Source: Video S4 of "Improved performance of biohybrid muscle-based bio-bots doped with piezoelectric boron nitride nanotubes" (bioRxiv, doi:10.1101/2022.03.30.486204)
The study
The authors cast C2C12 mouse myoblasts in a Matrigel/fibrin hydrogel, with or without BNNTs, and transfer the tissue around a 3D-printed PEGDA skeleton: two legs of unequal length joined by a thin bridge. They test whether BNNTs affect muscle and bio-bot performance.

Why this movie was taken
It is one of four tracking videos (BNNT-loaded or control, 2 or 4 Hz). By caption and file order, this is the control bio-bot (no BNNTs) stimulated at 2 Hz; no label in the frames confirms the sample or frequency. Bright-field microscopy, single panel, no fluorescent marker. Speed was compared at day 6 of differentiation, in DMEM, with biphasic pulses from two platinum rods. The blue box is the software tracking region, placed on a corner of the skeleton; the coloured trace is the path of its centre, colour indicating time. Printed clock: 0.40 to 20.00 s, about 0.2 s per frame. Scale bar 2 mm.

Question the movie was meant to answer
Does the bio-bot change position during electrical stimulation, and if so, along what path and how fast?

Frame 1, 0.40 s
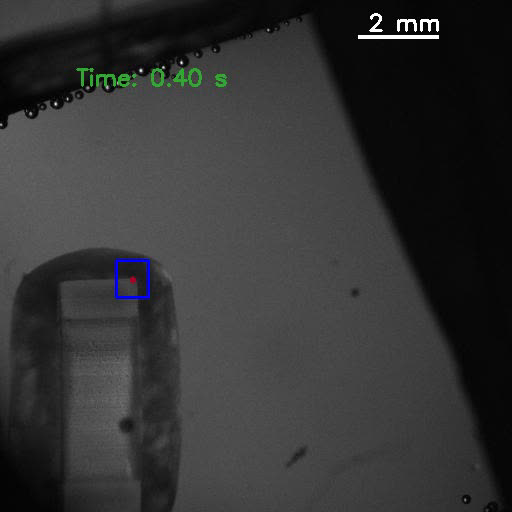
The bio-bot is a ring of engineered skeletal muscle stretched around a two-legged PEGDA skeleton. The frame shows its leading leg, the bridge and the start of the other leg's block, with dense, light-blocking tissue capping the leg and running as two bands along the bridge. By day 6, C2C12 myoblasts have normally fused into multinucleated myotubes, though single cells are not resolved here. In similar bio-bots the cells also compact their fibrin/Matrigel gel around the skeleton (PMC5476614), and the snug, rounded wrap fits a tissue under passive tension, with the stiff skeleton resisting it.

No nerve drives this muscle. Each field pulse should depolarise the myotube membranes, release calcium from the sarcoplasmic reticulum and start actomyosin shortening; calcium reuptake then lets the tissue relax and the skeleton recoil. Twitches pull the legs together, and because the legs differ in length, unequal friction can turn this symmetric pull into net steps. The experiment asks whether presumably BNNT-free muscle paced at 2 Hz does this, using the skeleton corner as a proxy for body position.

Bubbles line what is probably a platinum rod, suggesting electrolysis from current that has already flowed. The track is still a single point, so this is the starting position; one frame cannot show whether the muscle is resting or mid-twitch.

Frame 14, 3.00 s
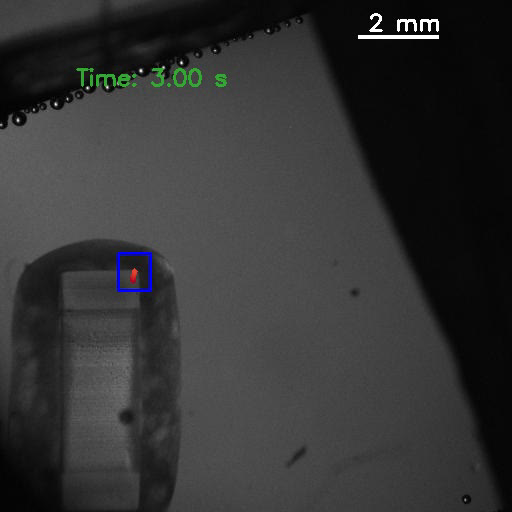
The muscle is twitching, and the twitches carry the whole bio-bot along its long axis. Several times in this interval, most fully near 0.8 and 1.8 s, the tissue cap is drawn about 50 µm toward the leading leg's block. The two blocks close by some 15-20 µm, the skeleton lurches forward, and all of it then springs back. That is what myotubes shortening around a PEGDA spring should do. The rhythm is about 1.9 per second by the printed clock, close to the nominal 2 Hz, though with about 2.7 frames per twitch only some are caught at full shortening.

Each cycle leaves a net gain. The skeleton corner, a mark on the bridge and the cap all end about 0.2 mm further on after 2.6 s (roughly 0.08 mm/s, or just over 40 µm per twitch). The visible leg leads and specks on the dish stay put, which rules out stage drift. The body also turns by nearly 1°, so pull or grip is probably uneven between its two sides.

Unequal leg friction probably rectifies the twitch, but which leg grips cannot be read from this view. New bubbles on the probable electrode suggest current is flowing; passive medium flow would not explain the rhythmic shortening.

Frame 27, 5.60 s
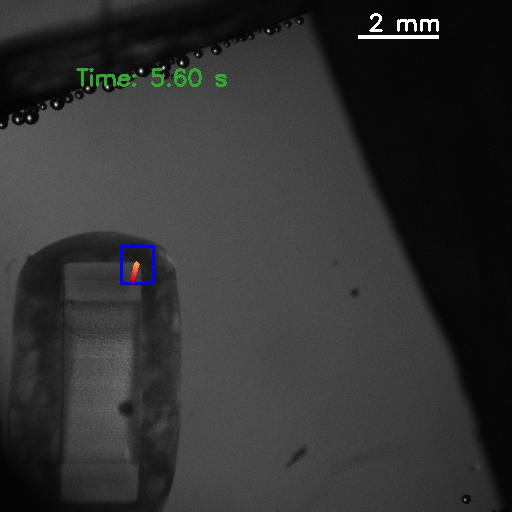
The bio-bot keeps walking by twitches, with the same end leading: the skeleton gains another 0.2 mm (about 0.08 mm/s). Full twitches are caught near 3.4 and 5.0 s, when the tissue cap is drawn back toward the leg while the bridge and both leg blocks jump forward by up to 60 µm. In the frames that follow, the skeleton stands still or slips back 10-25 µm as the muscle relaxes. These jumps and stops are single contraction and recoil phases, not long stalls; averaged over whole twitches the pace is nearly constant. The ratchet is therefore leaky: recoil gives back part of each lurch, and friction holds the rest.

The body turns by a further 0.7° or so in the same direction, with the leading corner shifting sideways more than the mark farther back. In step with the twitches, the muscle band on the outer side of the turn draws inward while the other hardly moves sideways. Probably one band pulls harder, although a slight roll of the body could look similar.

The far leg's block now shows its outer edge. Both ends finish the interval equally far advanced at nearly constant mean spacing, so the gain is whole-body travel. Continued bubble growth on the electrode suggests current still flows.

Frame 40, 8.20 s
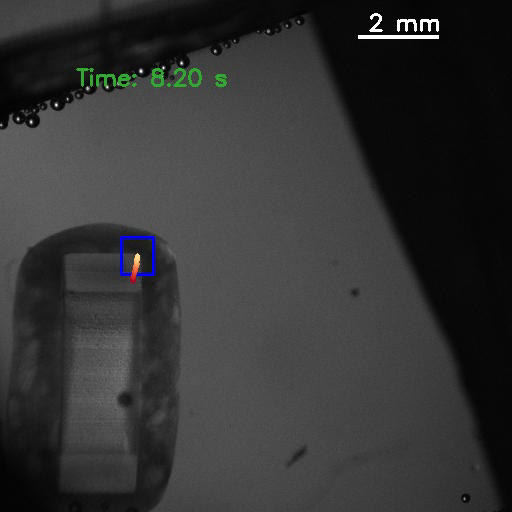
The muscle keeps driving the bio-bot forward without clear tiring: both ends of the skeleton and the tissue cap each advance a little over 0.2 mm in 2.6 s (about 0.08 mm/s), bringing the total to roughly 0.6-0.7 mm. About 15 twitches have passed since tracking began, and the cap is still drawn in by about 50-60 µm each time. The myotubes are therefore probably recovering their calcium and ATP between pulses. C2C12 myotubes paced at 1 Hz are known to keep contracting for hours (PMC3534077).

Full twitches show near 6.6 and 8.2 s, with the leg blocks drawn slightly together and the far end jumping about 60 µm forward. After the 6.6 s jump the far end slips back about 30 µm as the skeleton recoils, so backward slip is part of each step. This interval ends at full shortening, which slightly inflates the far end's gain.

The body also keeps turning the same way, by about 0.5°. This time the far end swings sideways more than the leading end, and against its slight shift. A persistent imbalance between the two muscle bands, or uneven grip under the legs, would do this. Bubbles have grown or gone from the probable electrode, so current likely still flows.

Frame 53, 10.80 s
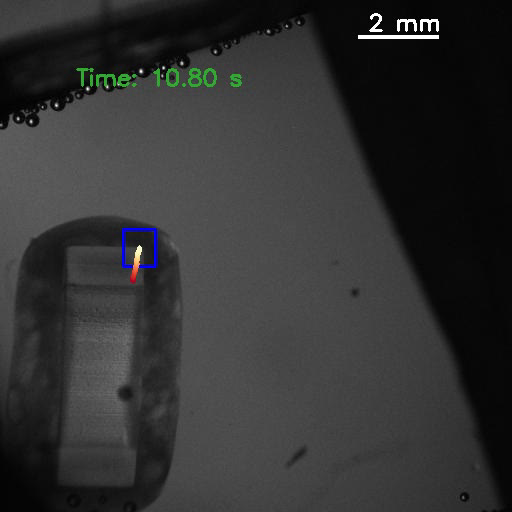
The muscle still carries the bio-bot forward by regular twitches, at about 0.07-0.08 mm/s once the twitches are averaged out, bringing the total to about 0.8 mm. Between the two ends of the interval the bridge mark and far end gain only about 0.15 mm, against 0.2 mm for the leading end and cap. This is not a loss of drive: the interval began at a full twitch, with the far end lurched forward and the cap pulled back, and it ends early in another, before full shortening.

The skeleton's advance therefore looks uneven from frame to frame but not from twitch to twitch. It slips back 10-30 µm after the 8.2 s contraction, creeps on, jumps about 50-60 µm at 9.8 s, then slips back again. Three twitches fill about eight frames, so a fully caught contraction recurs only every 1.6 s and gives a false impression of slow hesitations. The recoil itself is real and probably reflects the PEGDA bridge springing open as calcium is cleared.

The body turns nearly another 1° the same way, with its ends swinging oppositely, so the asymmetry in pull or grip persists. The electrode bubbles hardly change, but the continued rhythm of the tissue is better evidence that the muscle is being paced.

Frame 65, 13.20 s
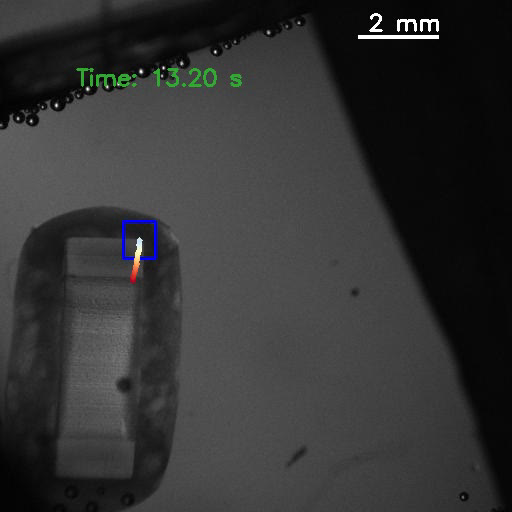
The engineered muscle still carries the bio-bot forward at an unchanged pace. The skeleton corner, bridge mark, far end and tissue cap each gain about 0.2 mm in 2.4 s (roughly 0.08 mm/s), bringing the total to about 1.0 mm. That is some 24 twitches at just over 40 µm each, with no clear fatigue.

Contractions are caught near full shortening at 11.4 and 13.0 s. Each time the cap is drawn toward the leg while the far end lurches forward a little more than the leading end, so the legs briefly close up. The far end then slips back about 20-30 µm after the 11.4 s lurch. Such lurch and recoil, locked to tissue shortening, would not come from smooth gliding under medium flow. It fits a far leg pulled forward by the muscle and only partly sliding back, though the height and contact of each leg are not visible.

The turn continues the same way but more slowly, by about half a degree. The leading corner runs straight while the far end swings sideways, so the leading leg may now grip more firmly. Bubbles at the far end travel with the body and jerk forward with it at each twitch, so they are probably attached; their buoyancy might lighten that leg and reduce its friction, but this is a guess.

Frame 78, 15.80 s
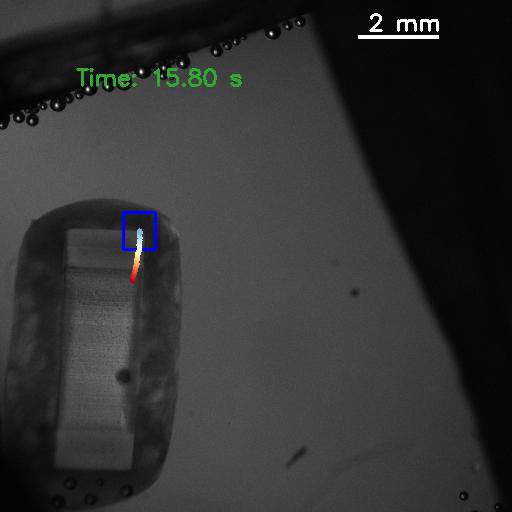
The muscle-skeleton unit keeps travelling at its usual pace. The skeleton corner, bridge mark, far end and tissue cap each advance about 0.2 mm in 2.6 s (roughly 0.08 mm/s), bringing the total to about 1.2 mm. About 29 twitches have passed with no slowing. The tissue lengthens again after every contraction, with the inward pull occupying a bit under half of each cycle. The myotubes therefore clear calcium and relax between pulses: these are separate twitches rather than a fused tetanus.

Progress is even from twitch to twitch, with the usual jump and smaller slip back, clearest around 14.6 s. The turn is fading to about 0.3°: the corner and bridge mark run almost straight while the far end shifts slightly sideways. Pull or grip on the two sides may be balancing out.

Two bubbles near the probable electrode's tip seem to have merged, which is no clear sign of new current. Nearby debris and a bubble on the dish stay put, which weakly argues against medium flow, though they may be stuck down.

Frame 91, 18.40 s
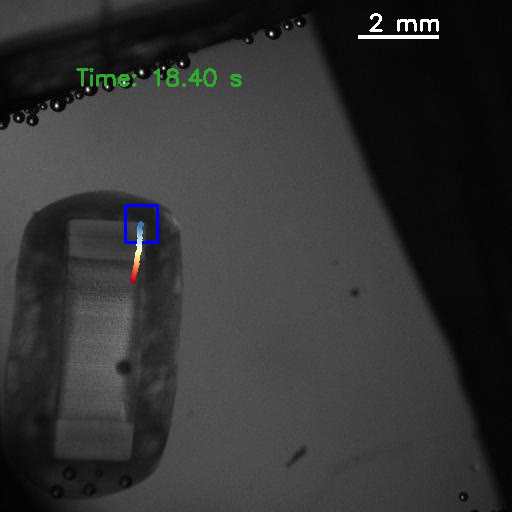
The muscle-skeleton unit keeps its pace late in the recording: the bridge mark, far end and tissue cap each advance about 0.2 mm in 2.6 s (roughly 0.08 mm/s), bringing the total to about 1.4 mm. Roughly 34 twitches have now passed. The cap is still pulled in by about 55 µm each time, at most slightly less than at the start, so fatigue is slight or absent. Twitches this far apart probably let the myotubes restore calcium and ATP.

Both the bridge mark and the skeleton ends advance in jumps, near 16.2, 17.8 and 18.4 s, each matched by shortening of the tissue. After the first two they slip back before creeping on; the last falls at the end of this interval. The jumps are therefore single steps of the muscle, sampled unevenly by the slow frame rate.

The turn picks up again, to about 0.5° in the same direction, as the leading corner shifts sideways while the far end hardly does. The earlier suggestion that the two sides were balancing out now looks premature; uneven pull or grip probably persists.

A cluster of bubbles near the probable electrode's tip has gone and a small one is now visible, which fits continued electrolysis. The bubbles at the far end still travel with the body, while one on the dish stays put.

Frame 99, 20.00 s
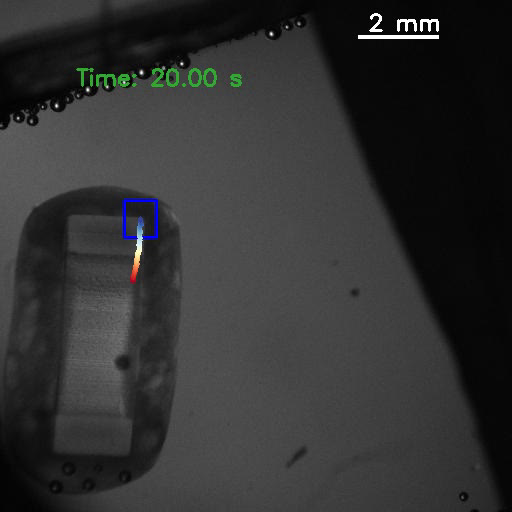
The muscle-skeleton unit is still twitching and travelling as the recording ends: bridge mark, both skeleton ends and tissue cap gain about 0.12 mm in 1.6 s (0.07-0.08 mm/s). The total for the tracked corner is about 1.5 mm in 19.6 s along a slightly curved path. That averages just over 40 µm per twitch over some 37 twitches, without clear fatigue.

The corner and bridge mark move together: they slip back after the 18.4 s contraction, creep, jump at 19.4 s, slip and pause, then jump again at 20.0 s. The last two jumps coincide with the cap being drawn toward the leg, so they are individual muscle twitches, and the pauses are relaxation phases rather than failed pulses. The regular beat, unchanged throughout, suits external pacing better than spontaneous contraction. The body also drifts slightly sideways, with no clear further turn.

A bubble near the probable electrode's tip has disappeared, and debris on the dish remains still. The movie establishes sustained locomotion made of twitch-sized steps. Twitch-driven walking is well supported, though no unstimulated period is shown and the grip of each leg stays unseen.

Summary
The bio-bot is a ring of engineered C2C12 muscle under passive tension around a stiff, two-legged skeleton. In such systems, field pulses depolarise myotubes, calcium release drives actomyosin shortening, and the skeleton recoils as calcium is cleared. Unequal leg friction can turn this cycle into net steps. The movie shows both the mechanical cycle and its outcome, though not the calcium or the grip under the legs.

The tissue twitches about 1.9 times per second by the printed clock. In each twitch the cap is drawn some 55 µm toward the leading leg, the two leg blocks close by roughly 15-20 µm, and the skeleton lurches forward, then slips part of the way back. The gain left over adds up: about 0.2 mm by 3.00 s, 0.4 mm by 5.60 s, 0.8 mm by 10.80 s, 1.2 mm by 15.80 s and 1.5 mm by 20.00 s, with the same end leading. Averaged over whole twitches the speed stays within about 0.07-0.09 mm/s, and twitch size falls by only about a tenth, so there is little sign of fatigue. Apparent hesitations are relaxation phases sampled by a slow camera. The body also pivoted just over 4° in total, fastest early on.

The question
Yes, the bio-bot changes position, and the movie answers this clearly. Comparing 0.40 with 20.00 s, the tracked skeleton corner moves about 1.5 mm, nearly straight along the body's long axis with a slight curve, at an average of 0.07-0.08 mm/s. The frames at 5.60, 10.80 and 15.80 s show steady progress, and still debris on the dish rules out stage drift.

The cause is now largely answered. Forward lurches coincide with shortening of the tissue at a fixed rhythm, while debris shows none of it. Medium flow alone would not do this. The rhythm fits 2 Hz pacing, allowing for a slightly slow clock; a companion control movie captioned 4 Hz shows a different apparent rhythm. Some 37 twitches give just over 40 µm each. There is no unstimulated period, the frames cannot confirm the absence of BNNTs, and one movie cannot show BNNTs' effect.

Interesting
1. The body turns persistently one way, most before about 11 s. With each twitch the muscle band on the outer side of the turn draws inward by about 20-30 µm, while the other hardly moves sideways. The bands may pull unequally, perhaps from uneven myotube content or compaction (both look patchy), although body roll or unequal leg grip could contribute. The turn is clear; its cause is a guess. Rotate the bot relative to the electrodes, then compare band forces and myosin staining on each side.

2. Each step is a leaky ratchet: the far end lurches about 50 µm, slightly more than the leading end, and partly slips back. This fits a far leg dragged forward as the legs close, but both ends move and neither foot is seen. The lurch and recoil are well supported; the grip sequence is speculative. Film from the side above 50 frames per second with logged pulses, and change the friction under one leg.

3. Bubbles at the far end travel with the body and jerk with every twitch, so they are probably attached. Their lift could reduce that leg's friction and bias direction. Co-travel is well supported; an effect on walking is speculative. Remove them, or add bubbles to the other leg, and compare speed and direction.

